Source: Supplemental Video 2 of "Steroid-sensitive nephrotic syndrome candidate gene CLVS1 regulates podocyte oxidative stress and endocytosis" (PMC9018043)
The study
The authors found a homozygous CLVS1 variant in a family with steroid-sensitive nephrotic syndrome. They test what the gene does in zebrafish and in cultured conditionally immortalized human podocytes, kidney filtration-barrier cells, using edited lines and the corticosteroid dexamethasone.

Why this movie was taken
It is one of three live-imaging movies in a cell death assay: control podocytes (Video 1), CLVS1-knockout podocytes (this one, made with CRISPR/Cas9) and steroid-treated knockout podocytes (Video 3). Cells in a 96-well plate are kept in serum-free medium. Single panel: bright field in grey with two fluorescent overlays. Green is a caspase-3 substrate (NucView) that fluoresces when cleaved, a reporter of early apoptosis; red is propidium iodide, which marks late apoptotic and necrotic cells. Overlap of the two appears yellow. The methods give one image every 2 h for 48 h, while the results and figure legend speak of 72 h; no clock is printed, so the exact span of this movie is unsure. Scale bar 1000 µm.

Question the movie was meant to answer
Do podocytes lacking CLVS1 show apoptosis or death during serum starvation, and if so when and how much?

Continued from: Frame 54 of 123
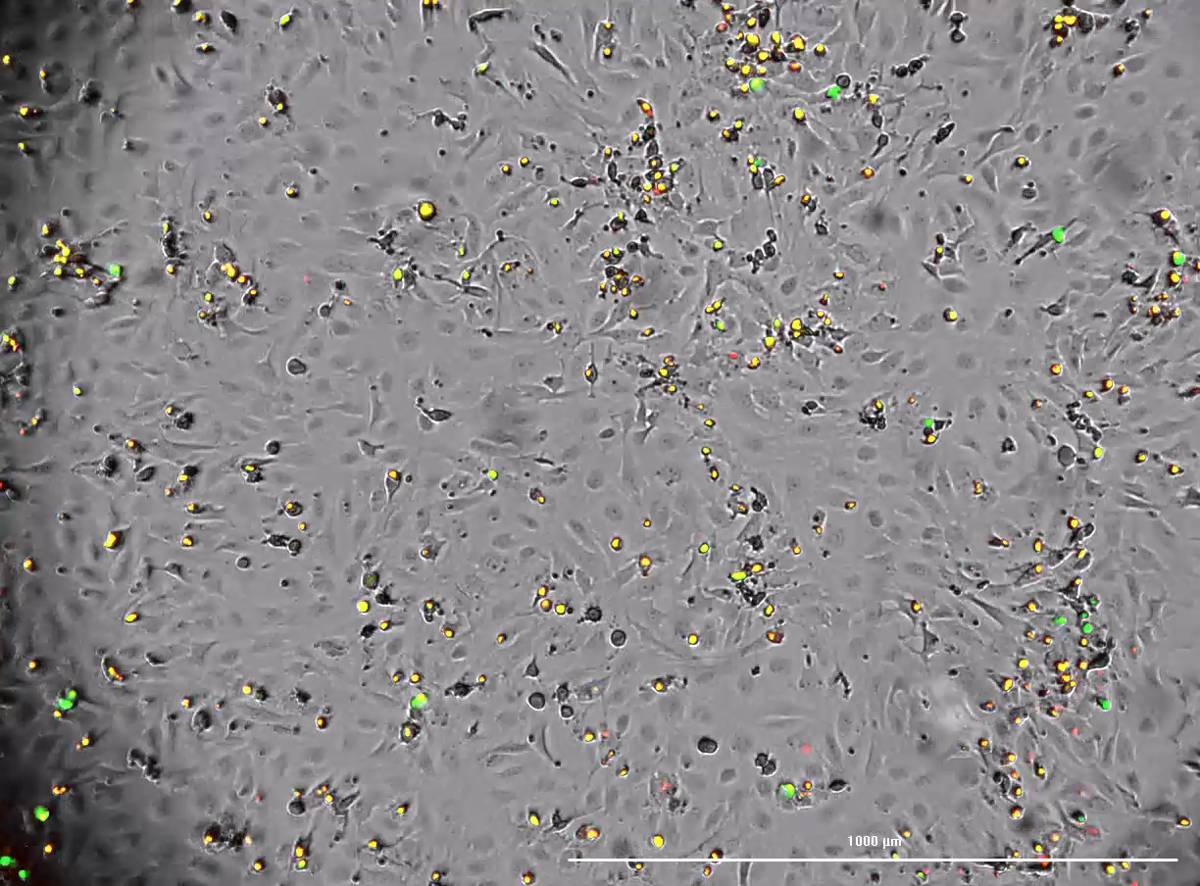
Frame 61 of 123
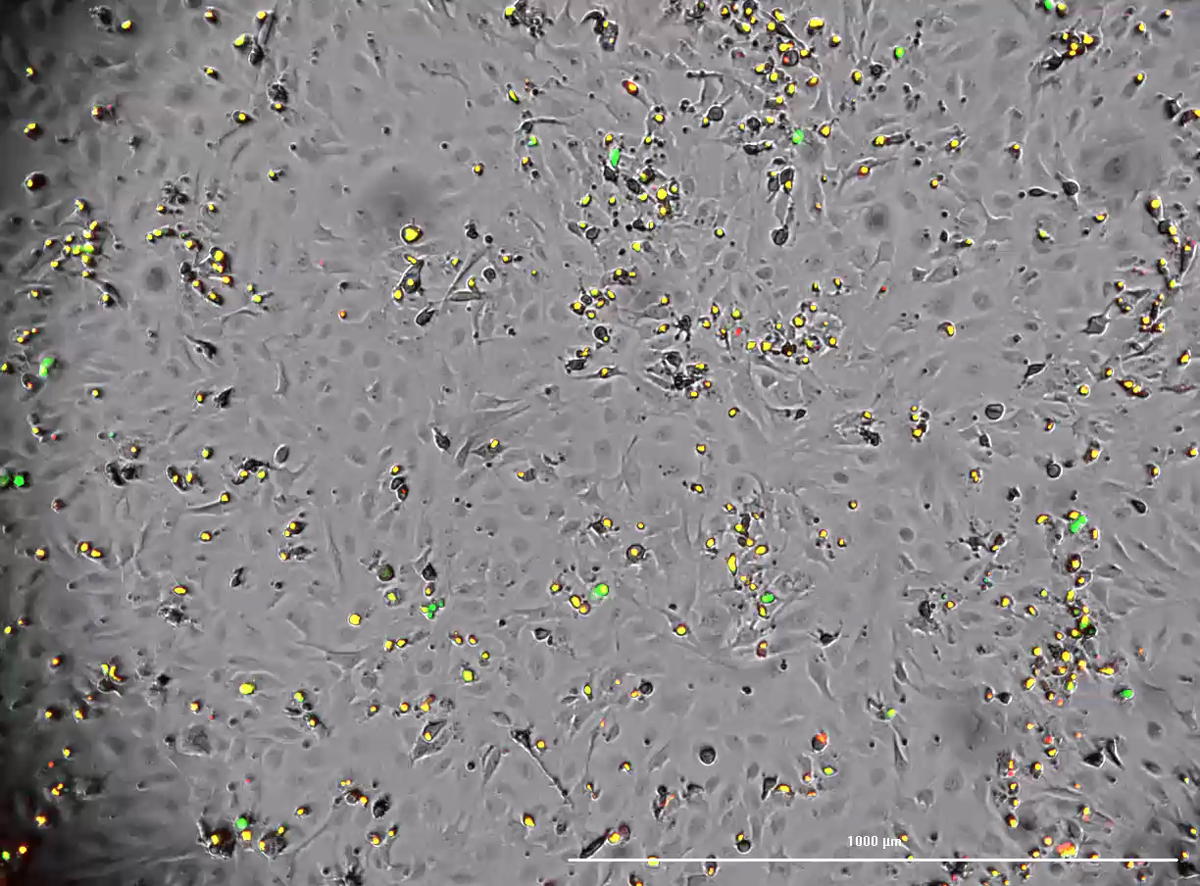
Caspase-3 activation continues among the knockout podocytes, and most cells that recently entered it have now lost membrane integrity. Beside the left-edge knot, a column of contracted, mostly unlabelled cells gains NucView at one end, then breaks up into small bodies carrying both labels. This supports contraction as an early stage of death. NucView-bright cells in the right patch and lower left follow the same sequence, while new ones appear near the shadowed edge and in the upper central cluster.

The dim NucView-positive rounded cell left of centre still lacks clear propidium iodide, so it remains a slow exception. A larger body in the lower right carries strong propidium iodide with little NucView, which could mean late apoptosis with a faded reporter or, less likely, primary necrosis.

One smooth, round, unlabelled cell below centre persists across these images. At 2 h per image, that is long for normal mitosis, so it may be arrested or loosening its attachment. Smooth round cells have become scarcer overall, so division is probably slowing as the sheet loses cells. Most of the flat sheet survives.

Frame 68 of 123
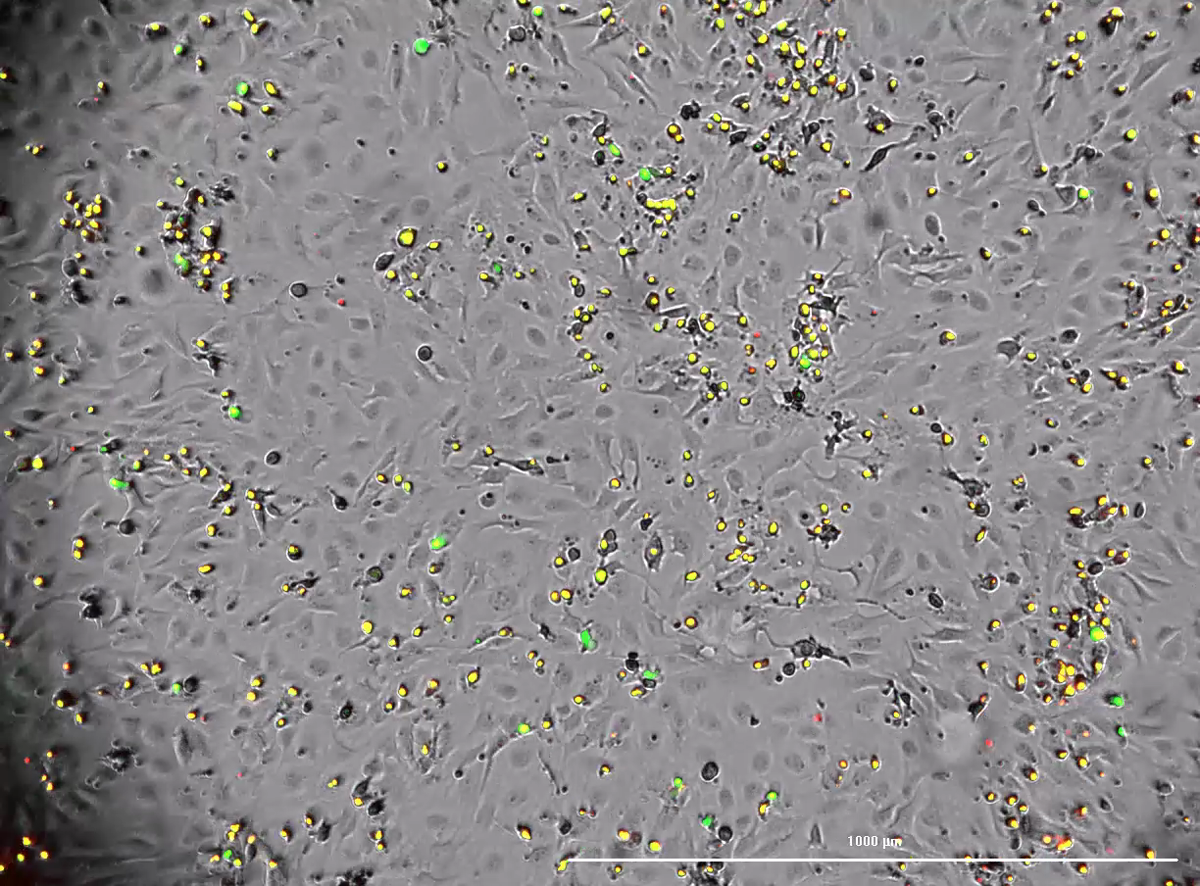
Caspase-3 activation continues at a steady or slightly higher rate among the knockout podocytes, and it is now more dispersed: NucView-only cells have appeared at many separate sites left of and below centre, as well as in the established knots. Most earlier ones have progressed. The NucView-bright cells at the shadowed edge gave way to bodies that also carry propidium iodide within one or two images.

Near that edge, a dark, unlabelled, contracted cluster first shows weak NucView, then a bright NucView-positive cell at about the same place, again putting contraction ahead of detectable caspase activity. The propidium iodide-rich body in the lower right shrinks to a small spot with almost no NucView. That leaves faded late apoptosis and primary necrosis both possible.

The smooth, round cell below centre still excludes both labels, which makes normal mitosis less likely and prolonged arrest or loosened adhesion more plausible. Between the knots, flat cells with intact nuclei still cover most of the surface, so the loss remains gradual.

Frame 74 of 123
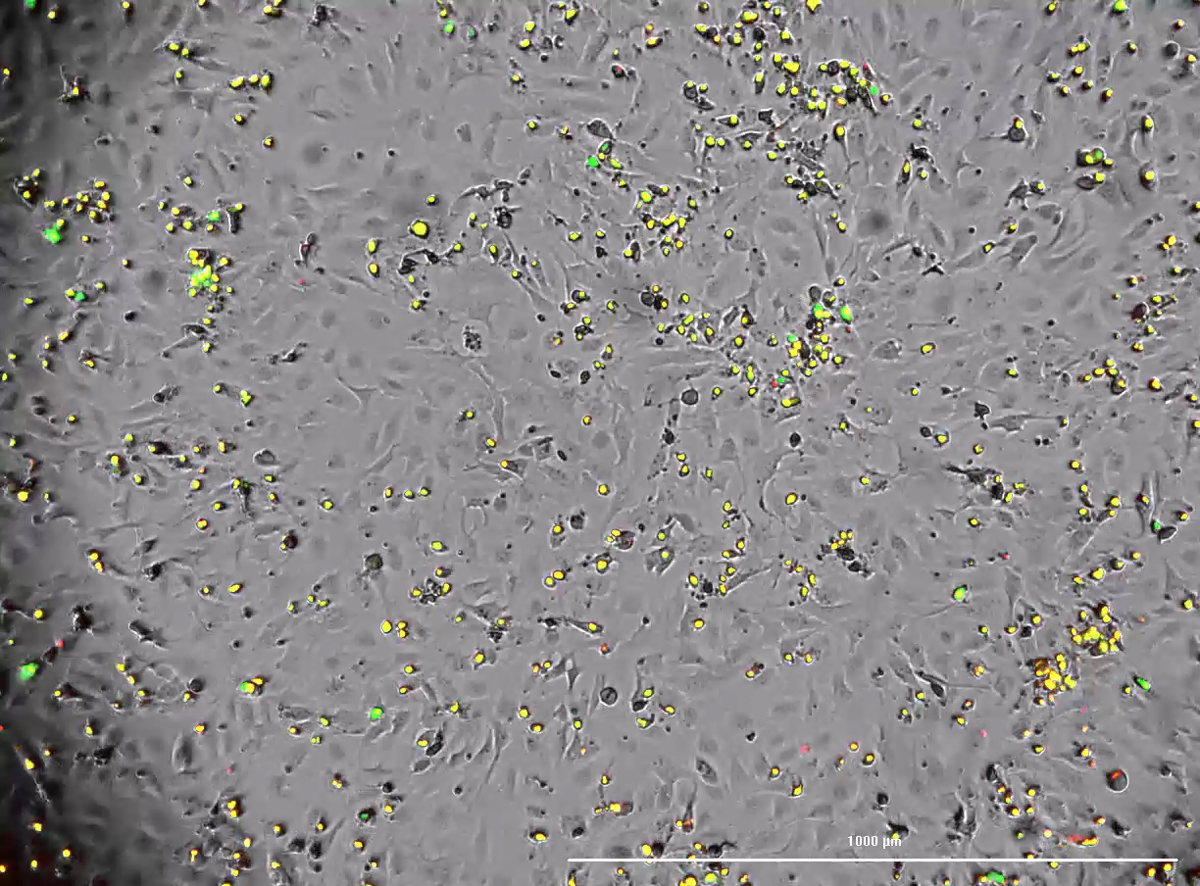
Caspase-3 activation persists but is not accelerating: NucView-only podocytes remain about as few, while most of the scattered ones from the last note have become double-labelled remains. Their commitment was therefore followed by membrane failure within one or two images. New NucView-bright cells now appear mainly at the shadowed edge, in the left-edge knot and at the right end of the central chain, so activation has again concentrated where cells were already contracted.

The left-edge column breaks up, and its lower part draws into a tight knot where NucView and propidium iodide overlap, probably because dying cells lose matrix adhesion but cling together. Nearby, a dark, knobbly, mostly unlabelled cluster gains weak NucView, again placing contraction first.

Several smooth, round cells on the left lose that shape without labelled remains, and two are replaced by flatter, unlabelled cells, supporting respreading. The persistent round cell below centre flattens into an elongated, unlabelled cell in the same place, so even prolonged rounding, about 12 h here, need not end in death. Flat, nucleated cells still cover most of the surface.

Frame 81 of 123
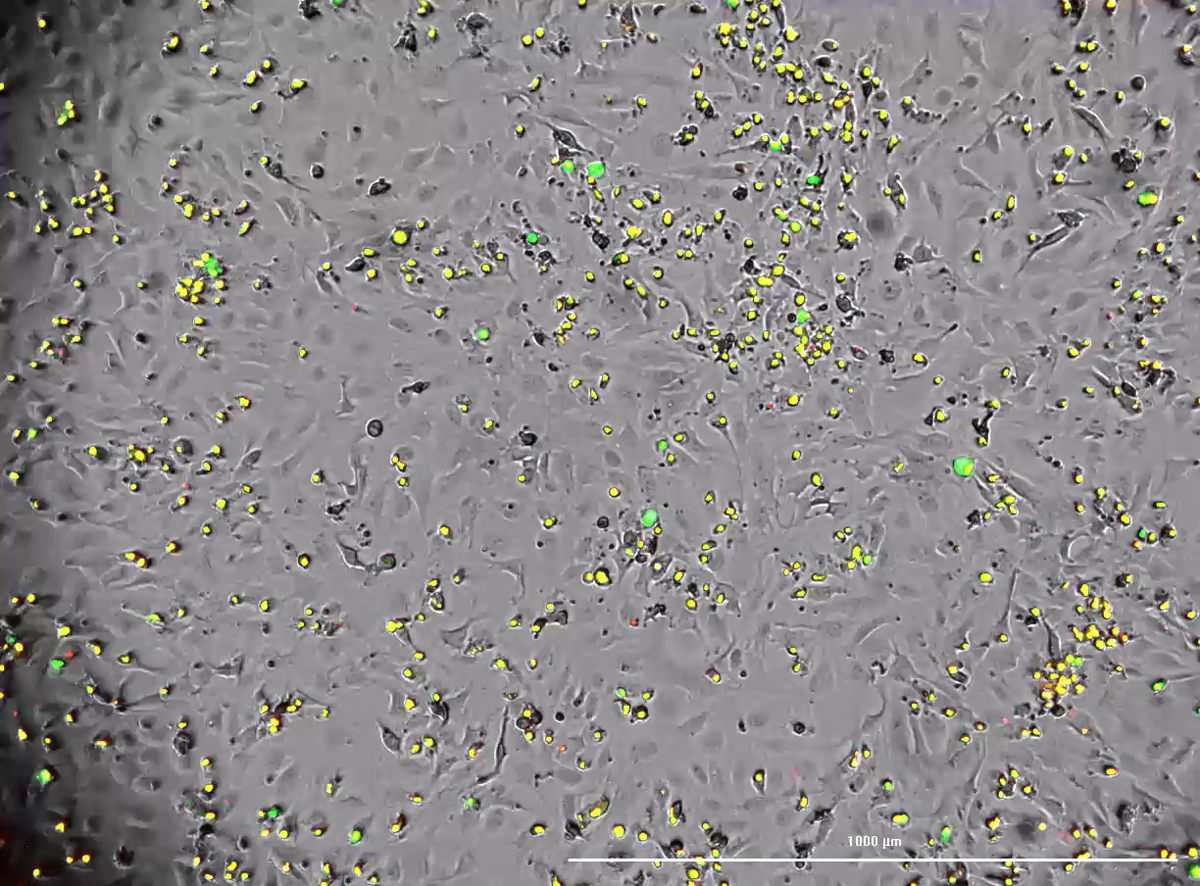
Apoptosis in the knockout podocytes is advancing as overlapping rounds, with remains carrying both labels accumulating as new cells activate caspase-3. In the left-edge knot, the NucView-bright area becomes almost entirely double-labelled, then one part turns NucView-bright again. At the right end of the central chain, NucView-only cells similarly give way to double-labelled bodies before another appears. These knots therefore probably still hold cells at different stages, recruited in turn.

Below centre, a contracted, unlabelled cluster gains one large NucView-bright cell at its edge, again placing contraction before detectable caspase activity. Near the shadowed edge, a NucView-bright clump appears, then shrinks and gains propidium iodide by the next image. By contrast, a NucView-bright pair beside a spindle-shaped cell in the upper centre still largely excludes propidium iodide over that step.

A smooth, round cell left of centre newly appears and stays unlabelled for two images, so rounding alone still does not signal death. Flat cells continue to cover most of the surface.

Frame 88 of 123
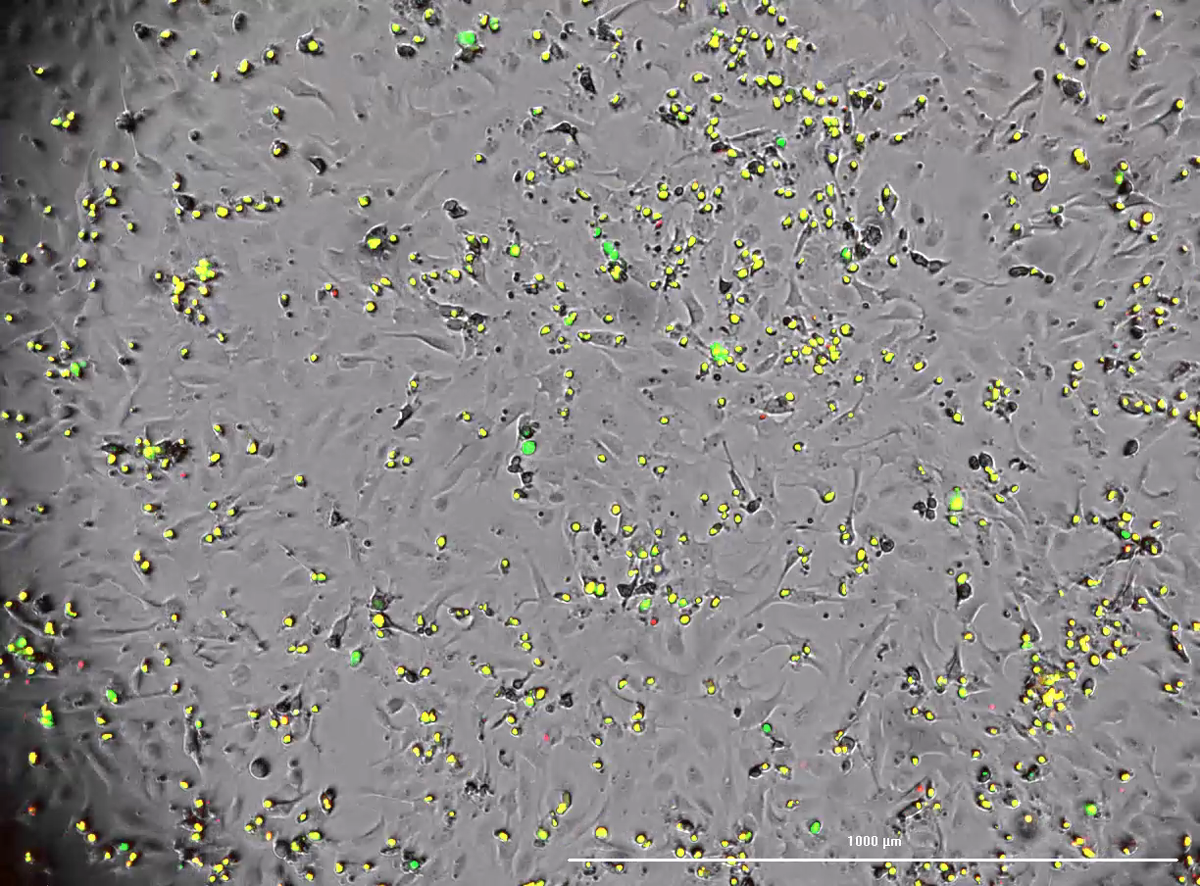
Apoptosis in the knockout podocytes continues at about the same pace: NucView-only cells remain few because new ones replace those that lose membrane integrity. In the left-edge knot and the right patch, the remaining NucView-only parts become double-labelled. Along the central chain, a dark, contracted cluster gains weak NucView, then a bright, irregular signal. A contracted, knobbly group left of centre also gains a NucView-bright cell, again placing contraction before detectable caspase activity.

Timing varies even between nearby cells. One cell right of the central chain turns NucView-positive and gives way to small double-labelled bodies within one image. The large NucView-bright cell farther right changes little over one image, then shrinks as propidium iodide overlaps its core, probably as the nucleus condenses and its membrane fails.

The smooth, round cell left of centre disappears without obvious labelled remains, compatible with respreading or detachment. Flat, nucleated cells still cover much of the surface, but the first sizeable cell-free gaps now show in the upper right half, so losses are no longer filled in by division or spreading.

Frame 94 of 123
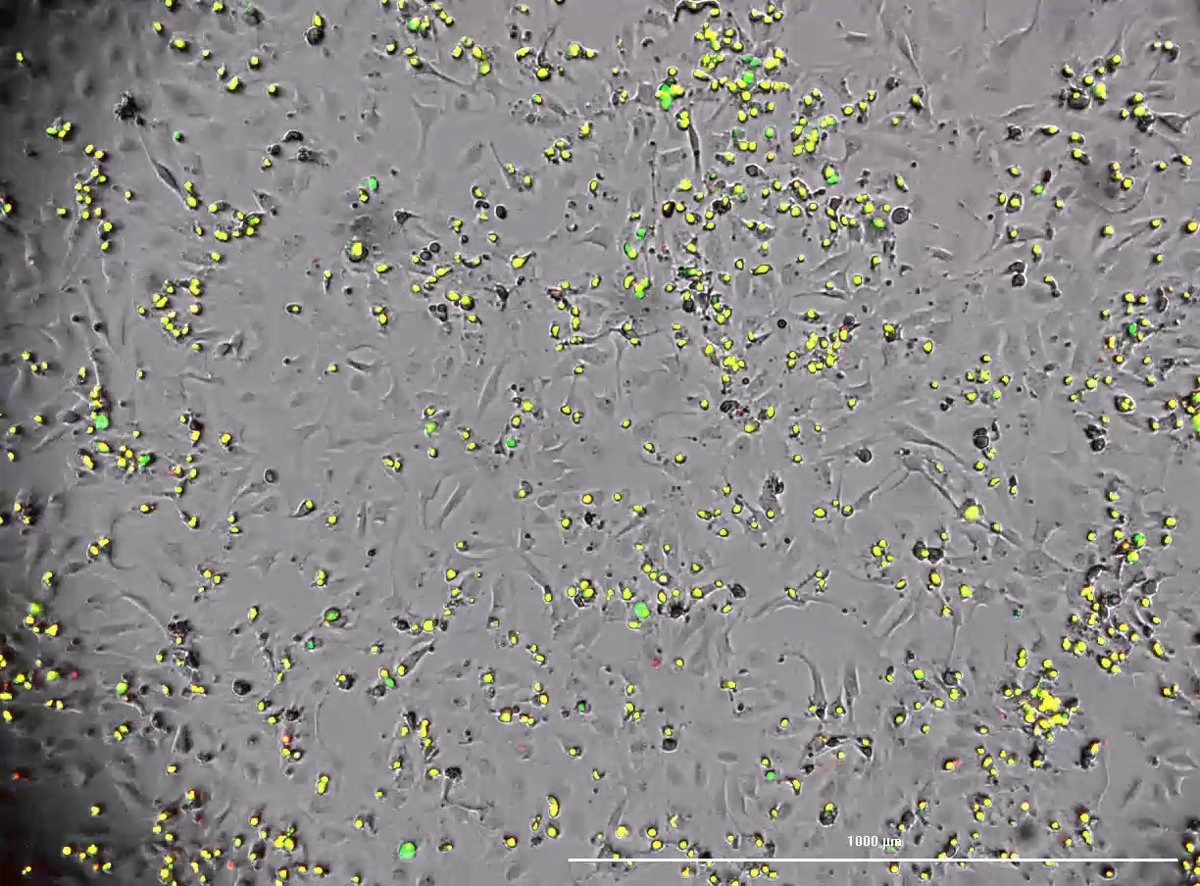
The knockout sheet is now visibly thinning: cell-free gaps open between survivors, many of which have become long and stretched. Deaths are outrunning replacement, although flat, nucleated cells still occupy much of the surface.

Apoptosis continues in local rounds, and the top cluster shows the clearest renewal. Several large NucView-bright cells have appeared among its double-labelled remains, so podocytes there were still alive, or at least below the caspase threshold, despite earlier deaths around them. The contracted group below centre also gains a large NucView-bright cell.

Membrane failure follows at different speeds. The large cell right of centre becomes mostly double-labelled in the next image, whereas a cell near the shadowed edge gains propidium iodide more gradually over two. The dim, rounded cell left of centre that was NucView-positive many images ago is still there with little propidium iodide, and its NucView has brightened again.

At the shadowed edge, a swollen, weakly NucView-positive body containing double-labelled fragments appears, then gives way to small remains, probably through secondary necrosis. The upper-left knot loosens into an open arc, so dead cells in knots do not stay firmly attached.

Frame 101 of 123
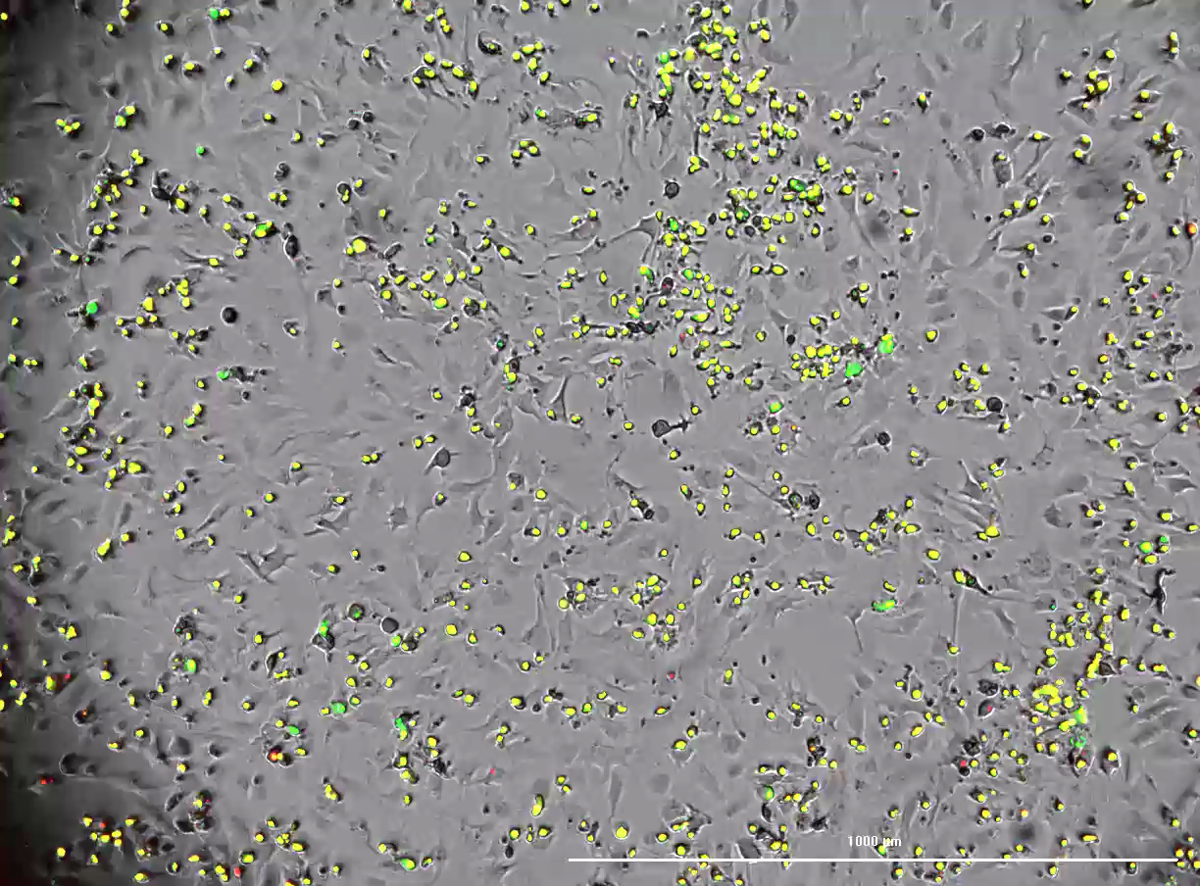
Apoptosis keeps recruiting podocytes that have already contracted, and the interval from contraction to caspase-3 activity to membrane failure is short. Left of the right patch, a dark, star-shaped, unlabelled cell is replaced within one image by a fragmented NucView-positive body. At the right end of the central chain, a dark cluster beside older remains likewise gives way to two large NucView-bright cells. Shape collapse, probably from actomyosin contraction and lost adhesion, again precedes detectable caspase activity.

Most earlier NucView-bright cells have since lost membrane integrity. Those in the top cluster are now largely double-labelled, and a bright cell right of centre leaves a string of small double-labelled bodies after one image. The NucView-bright cell in the right patch changes more slowly, becoming speckled and only partly overlapping propidium iodide.

Several NucView-positive cells also appear below and left of centre, so activation is not confined to the knots. Long, branched podocytes right of centre rearrange without gaining label. Cell-free gaps persist between them and the remaining flat, nucleated cells, so the survivors no longer form a closed sheet.

